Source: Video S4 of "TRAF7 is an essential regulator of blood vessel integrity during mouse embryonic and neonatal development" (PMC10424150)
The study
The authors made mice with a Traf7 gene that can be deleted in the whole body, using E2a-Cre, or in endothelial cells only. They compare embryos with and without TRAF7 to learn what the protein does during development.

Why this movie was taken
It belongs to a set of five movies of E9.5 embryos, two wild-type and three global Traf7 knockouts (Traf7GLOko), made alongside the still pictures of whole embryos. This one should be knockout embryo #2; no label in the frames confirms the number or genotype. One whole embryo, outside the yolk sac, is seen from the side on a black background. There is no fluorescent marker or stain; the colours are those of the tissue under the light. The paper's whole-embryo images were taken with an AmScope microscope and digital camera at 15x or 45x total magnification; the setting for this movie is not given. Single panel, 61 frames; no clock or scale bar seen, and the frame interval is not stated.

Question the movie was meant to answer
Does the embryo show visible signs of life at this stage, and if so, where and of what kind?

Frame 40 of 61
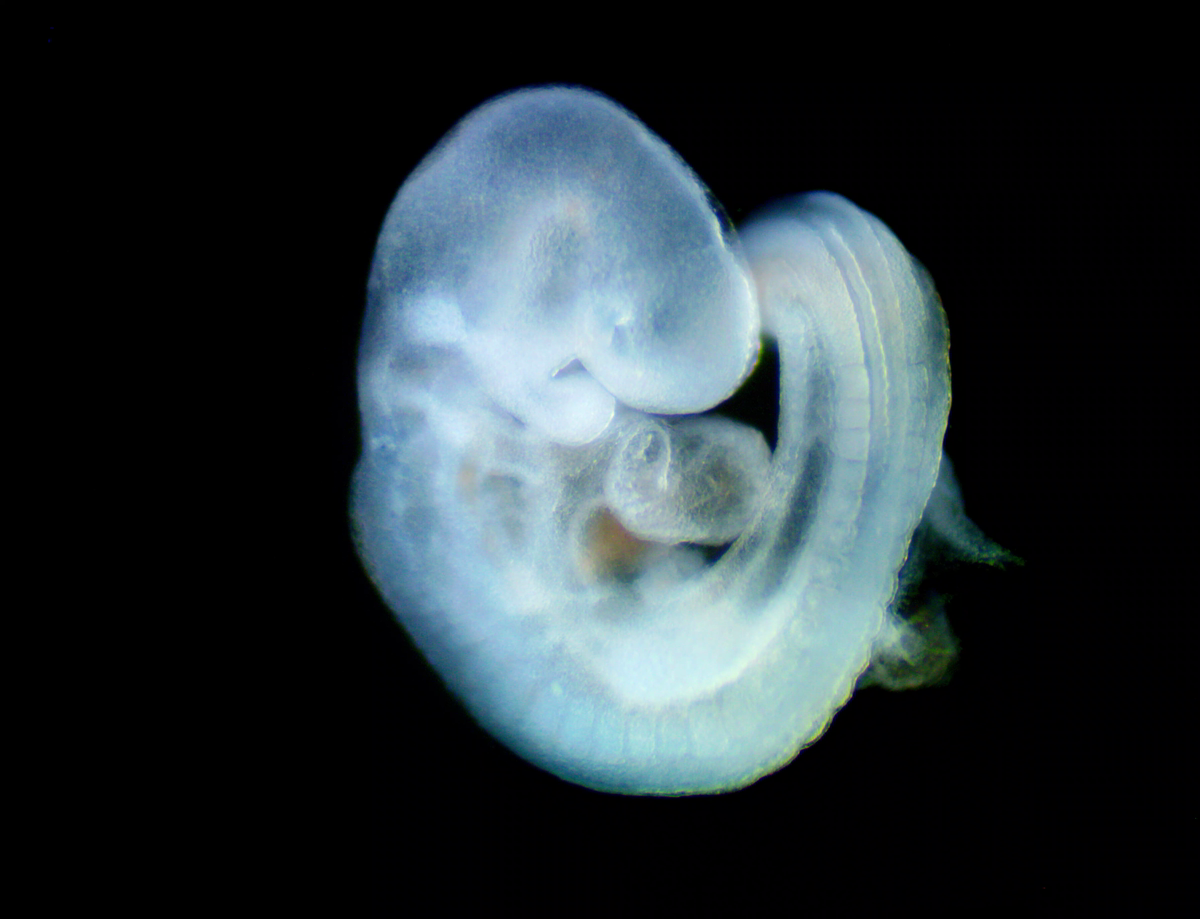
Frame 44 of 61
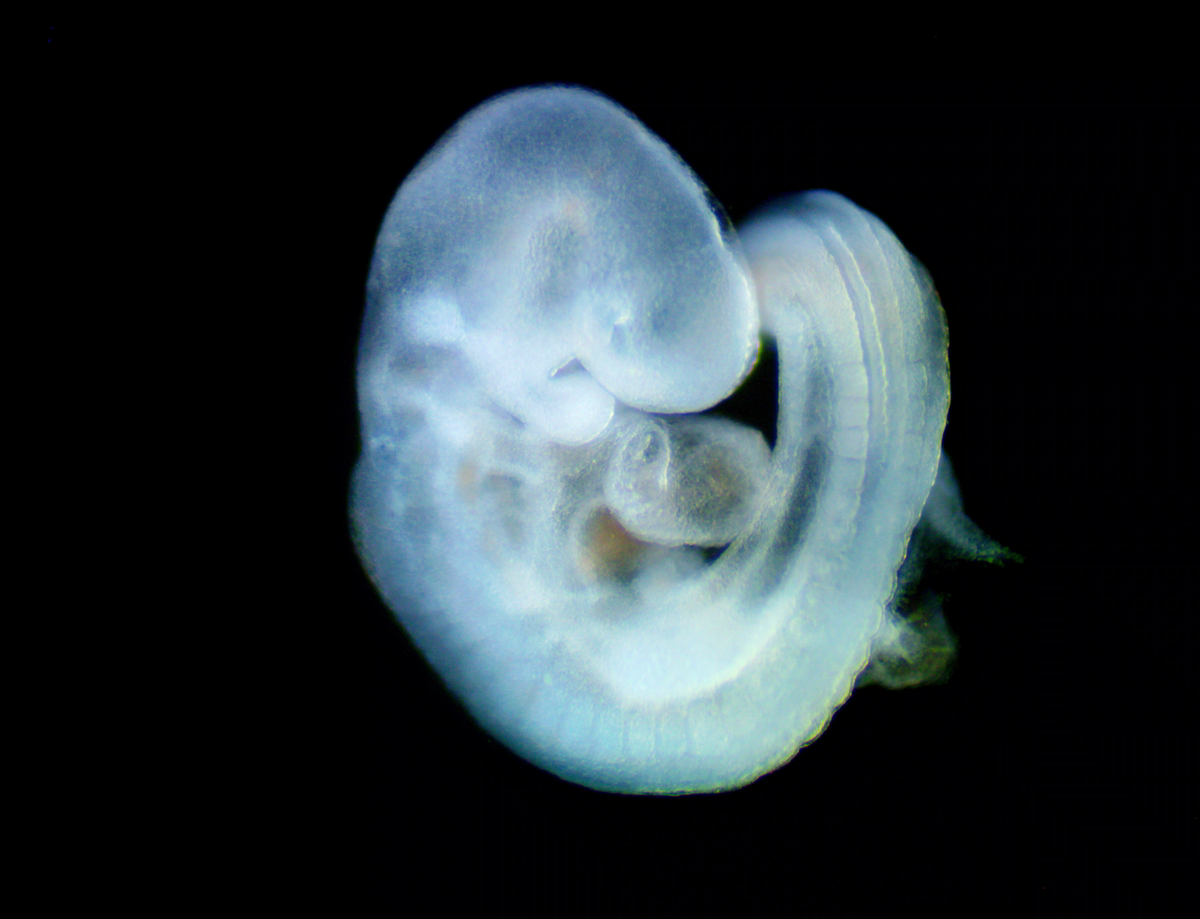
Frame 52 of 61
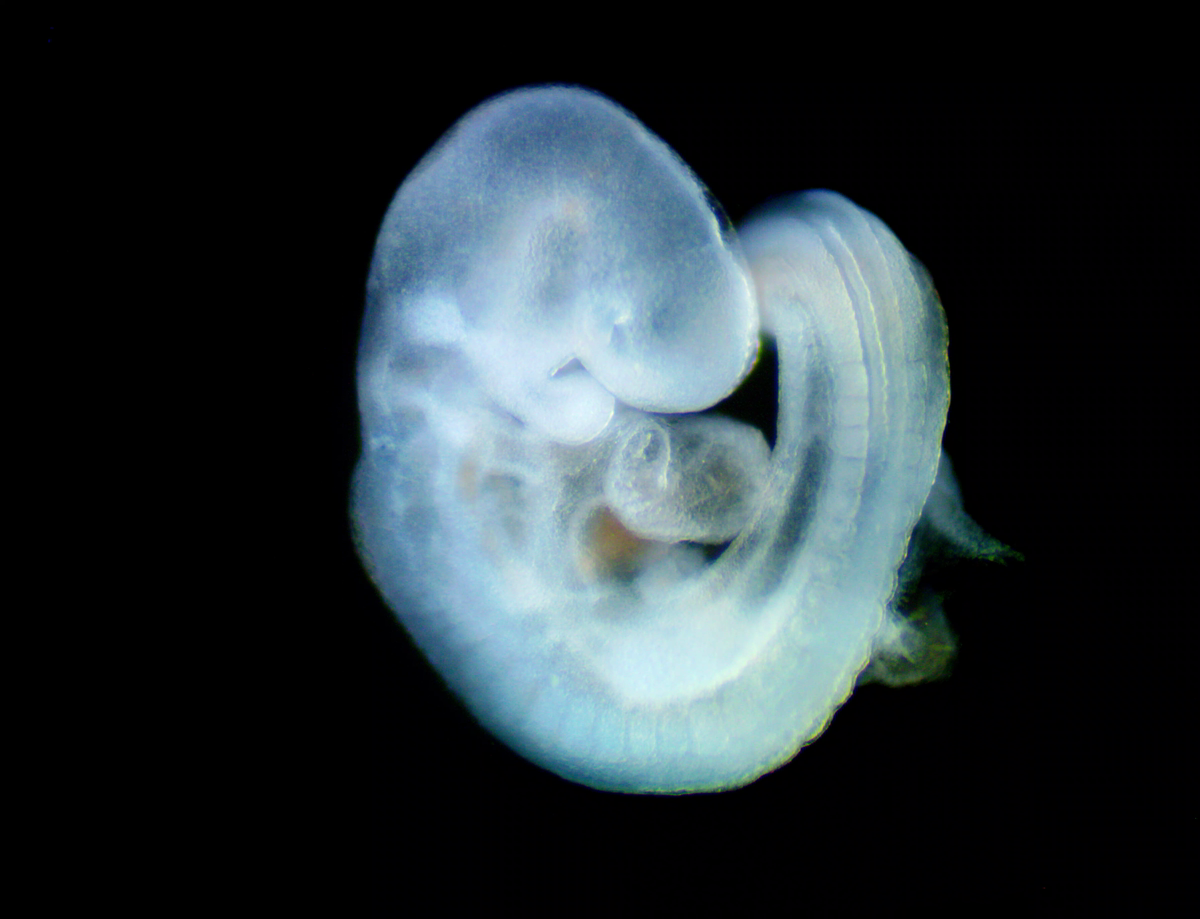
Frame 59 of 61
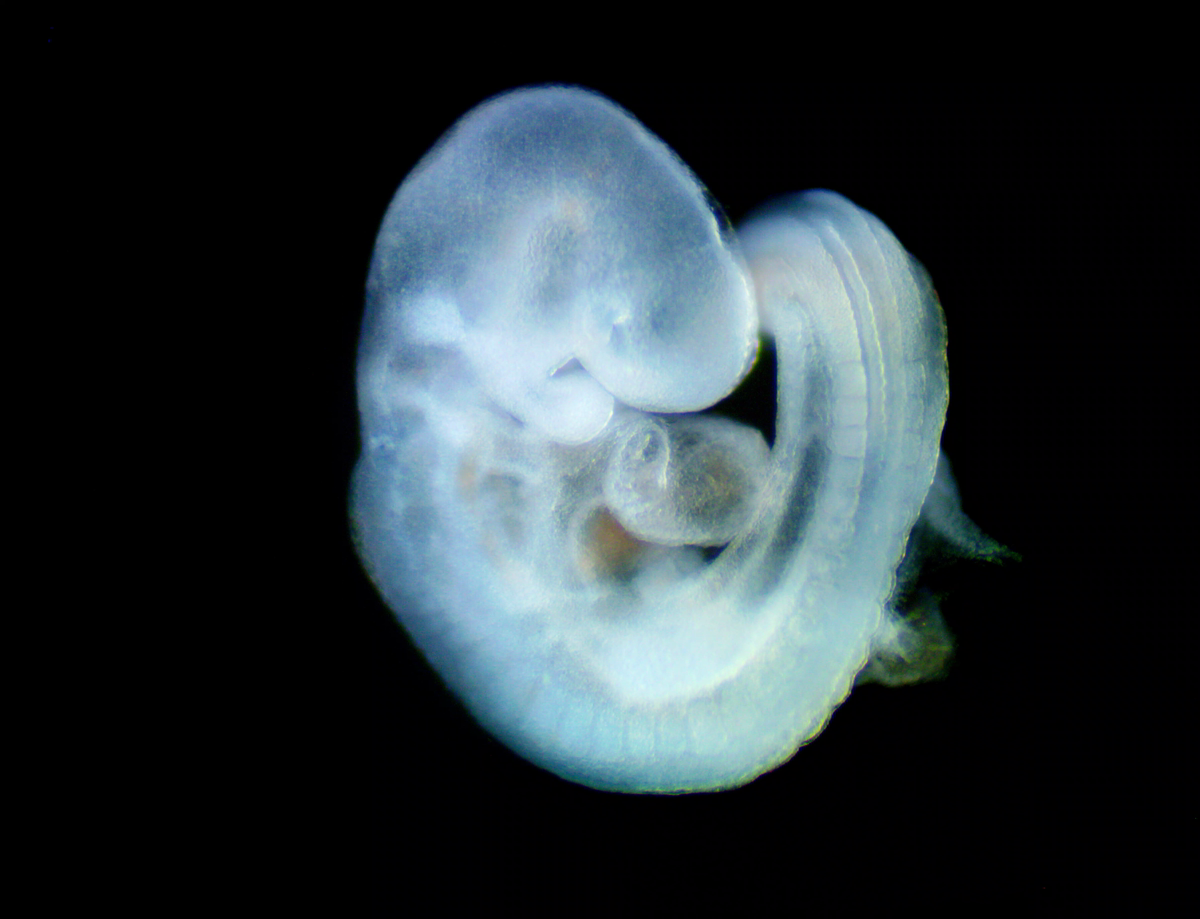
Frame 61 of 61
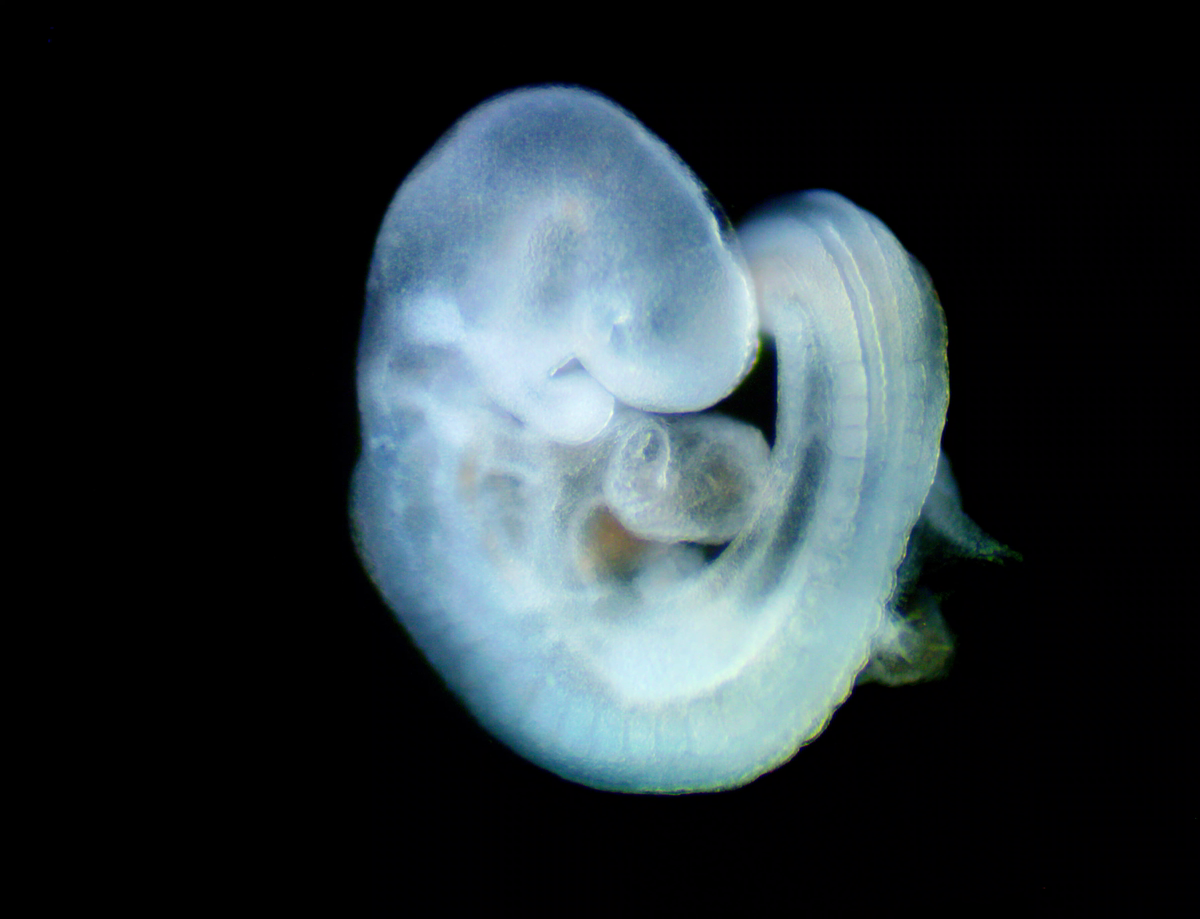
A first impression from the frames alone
One beat is dropped at about twice the usual cycle, and both chambers rest together in a filled-ventricle state. Seen: after the contraction at frames 51-52 the ventricle refills and stays brown and expanded to frame 60, then contracts abruptly at 61; the inflow blood stays pale throughout. Ten earlier contractions came every four to six frames. Inference: a gap near double the cycle suits a single failed pacemaker discharge or exit block at the inflow, leaving the rhythm's timing intact. A simple gradual stop would not resume on schedule. A block between atrium and ventricle would leave the atrium cycling, and no such cycling is seen. Established: embryonic hearts are sensitive to cooling and low oxygen, so this need not be caused by the genotype.

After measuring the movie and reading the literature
One skipped heartbeat in a mouse embryo
In one filmed 9.5-day mouse embryo, probably lacking TRAF7, the ventricle paused once (1 of 50 beat intervals across five films), refilling slowly and staying full for nearly two normal cycles before contracting again; the cause, and whether the atrium paused too, cannot be told.

What the movie cannot settle comes first. It has no timestamps, no independent view of the atrium, and no beats after the pause, so the proposed mechanism (one failed pacemaker discharge or exit block, with timing preserved) is untested.

What is seen is a single long pause of the ventricle. Contractions begin every 4.4 to 6.4 frames (mean 5.3, SD 0.6, nine intervals) until frame 51; the next begins between frames 60 and 61, 10.1 frames later. The ventricle refills and stays full meanwhile. Wall edge, blood colour and a roughly one-pixel rocking of the lower body agree. Frame 61 has the pattern and size of a normal contraction, and no step in 53-60 does.

A recording fault is unlikely but not excluded. No frames are repeated, lost frames would shorten the gap, and embryo drift per frame is not reduced in the pause, as denser capture would make it. That clock assumes steady drift and is weak at one of three edges.

The other four movies give 40 intervals and no long one, the largest being 1.23 times its own median. The count is 1 in 50: 1 of 33 in presumed knockouts, 0 of 17 in presumed wild types. Interval spread is somewhat higher in the knockouts, but that gives no usable genotype effect from five short clips.

Both chambers resting together is not shown. At the atrial edge 93% of the signal follows the ventricle, and a scan of 342 blocks found no periodic signal independent of the ventricle, even in regular beats. A blocked atrial beat could go unseen. In favour of an upstream pause, refilling took 5 frames against 1 to 3 in the nine other beats, as if no atrial kick filled the ventricle; stretched time would look the same. The length fits two of the earlier cycles (10.5), but is short of two recent ones (11.2). I infer an upstream pause at about 0.6 and AV block at about 0.35.

The source paper uses the movies only to show that knockouts are alive; no rhythm analysis was found in the text passages read, Figs 1-3 or the supplement text. Missed beats in filmed rodent embryos are known: dofetilide-exposed rat embryos show them. Low oxygen slows E9.5 mouse hearts, though skipping under those conditions was not reported in the passages read.

This is a probably real, solitary pause of a known kind. Minutes-long, time-stamped recordings of littermates at 37 C, with atrium and ventricle seen separately, would decide its cause.

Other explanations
(1) AV block with the atrium still beating. For: same ventricular record; cultured rat embryos given an IKr blocker miss beats in a way its authors call suggestive of AV blockade; the atrium cannot be seen independently. Against: slow refilling without a kick. About 0.35. (2) Pause of arbitrary length (late pacemaker firing, itself an upstream cause). For: intervals already vary 4.4-6.4 and the ratio to the recent ones is 1.81. Against: abrupt onset after a near-normal interval (5.3). About 0.3. (3) Irregular frame capture. For: no timestamps; slow refilling could be stretched time; knocks and white-balance shifts elsewhere in the clip. Against: drift per frame not reduced in the pause (clear at two edges, weaker at the head top), live frame differences, contraction at 61 as abrupt as others. About 0.06. (4) Genotype effect. For: only a presumed knockout shows it, and interval CVs are 0.10-0.11 in the three knockouts against 0.05-0.07 in the two wild types. Against: 1 of 33 against 0 of 17; 2 of 3 knockouts have none; frame quantisation inflates CV in the fast KO1; labels inferred from file order. About 0.1. (5) Cooling or oxygen stress. For: 2% oxygen slows E9.5 hearts by 16%; no temperature or gas control for the movies in the passages found. Against: that paper reports mean slowing, not skipped beats, and sibling clips are regular. Untested.

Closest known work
Nearest, opened: PMC5835481. Cultured GD13 rat embryos exposed to dofetilide show missed beats and irregular, uncoordinated contractions of filmed atria and ventricles; controls are regular. Same: skipped beats seen by video in a mid-gestation rodent embryo outside the uterus. Differs: rat, drug-induced, 30 frames/s, 37 C and gassed, chambers scored separately. Left as new here: only that one such pause occurs, undrugged, in one presumed Traf7-null mouse embryo.
PMC3229565 (opened): E9.5 mouse embryos in culture beat at 109 per minute at 37 C; 2% oxygen lowers the rate by about 16%. Same: stage and preparation. Differs: mean rates, not dropped beats.
PMC7641277 (abstract only): mice with cAMP-insensitive HCN4 show sinus dysrhythmia and sinus pauses. Same: pauses from pacemaker failure. Differs: a knock-in line studied for sinus node function, not E9.5 embryos.
PMC10424150 (source, opened): no rhythm analysis found.
PMC7712379 and PMC9866089 (passages read): nothing on skipped beats found there. A search for TRAF7 with heart rhythm returned no TRAF7 rhythm paper.

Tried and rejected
Phase correlation for drift: unreliable (stuck at 0 or jumping about 1.5 px at frames 57, 59 and 60), replaced by gradient-based shifts. PCA of the heart box: clean rhythm in the other four movies, but mixed with embryo knocks in the main one before frame 20, so local blood colour was used for timing. Phase mapping, atrial kymographs, regression on the ventricle and a 342-block scan to find an independent atrial beat: none found, even in regular beats. In WT2, atrial and vein cycles are strong, but 65% and 83% of their variance also follows the ventricle, so even a good view separates the chambers only partly at this frame rate. Largest single-frame refill step (4.8 against 5.4-13.2) gave little separation, so refill time was used. A small rise in a far-left vessel's colour in 56-59, perhaps venous pooling, was not pursued: the residual is extrapolated outside the fitted frames.

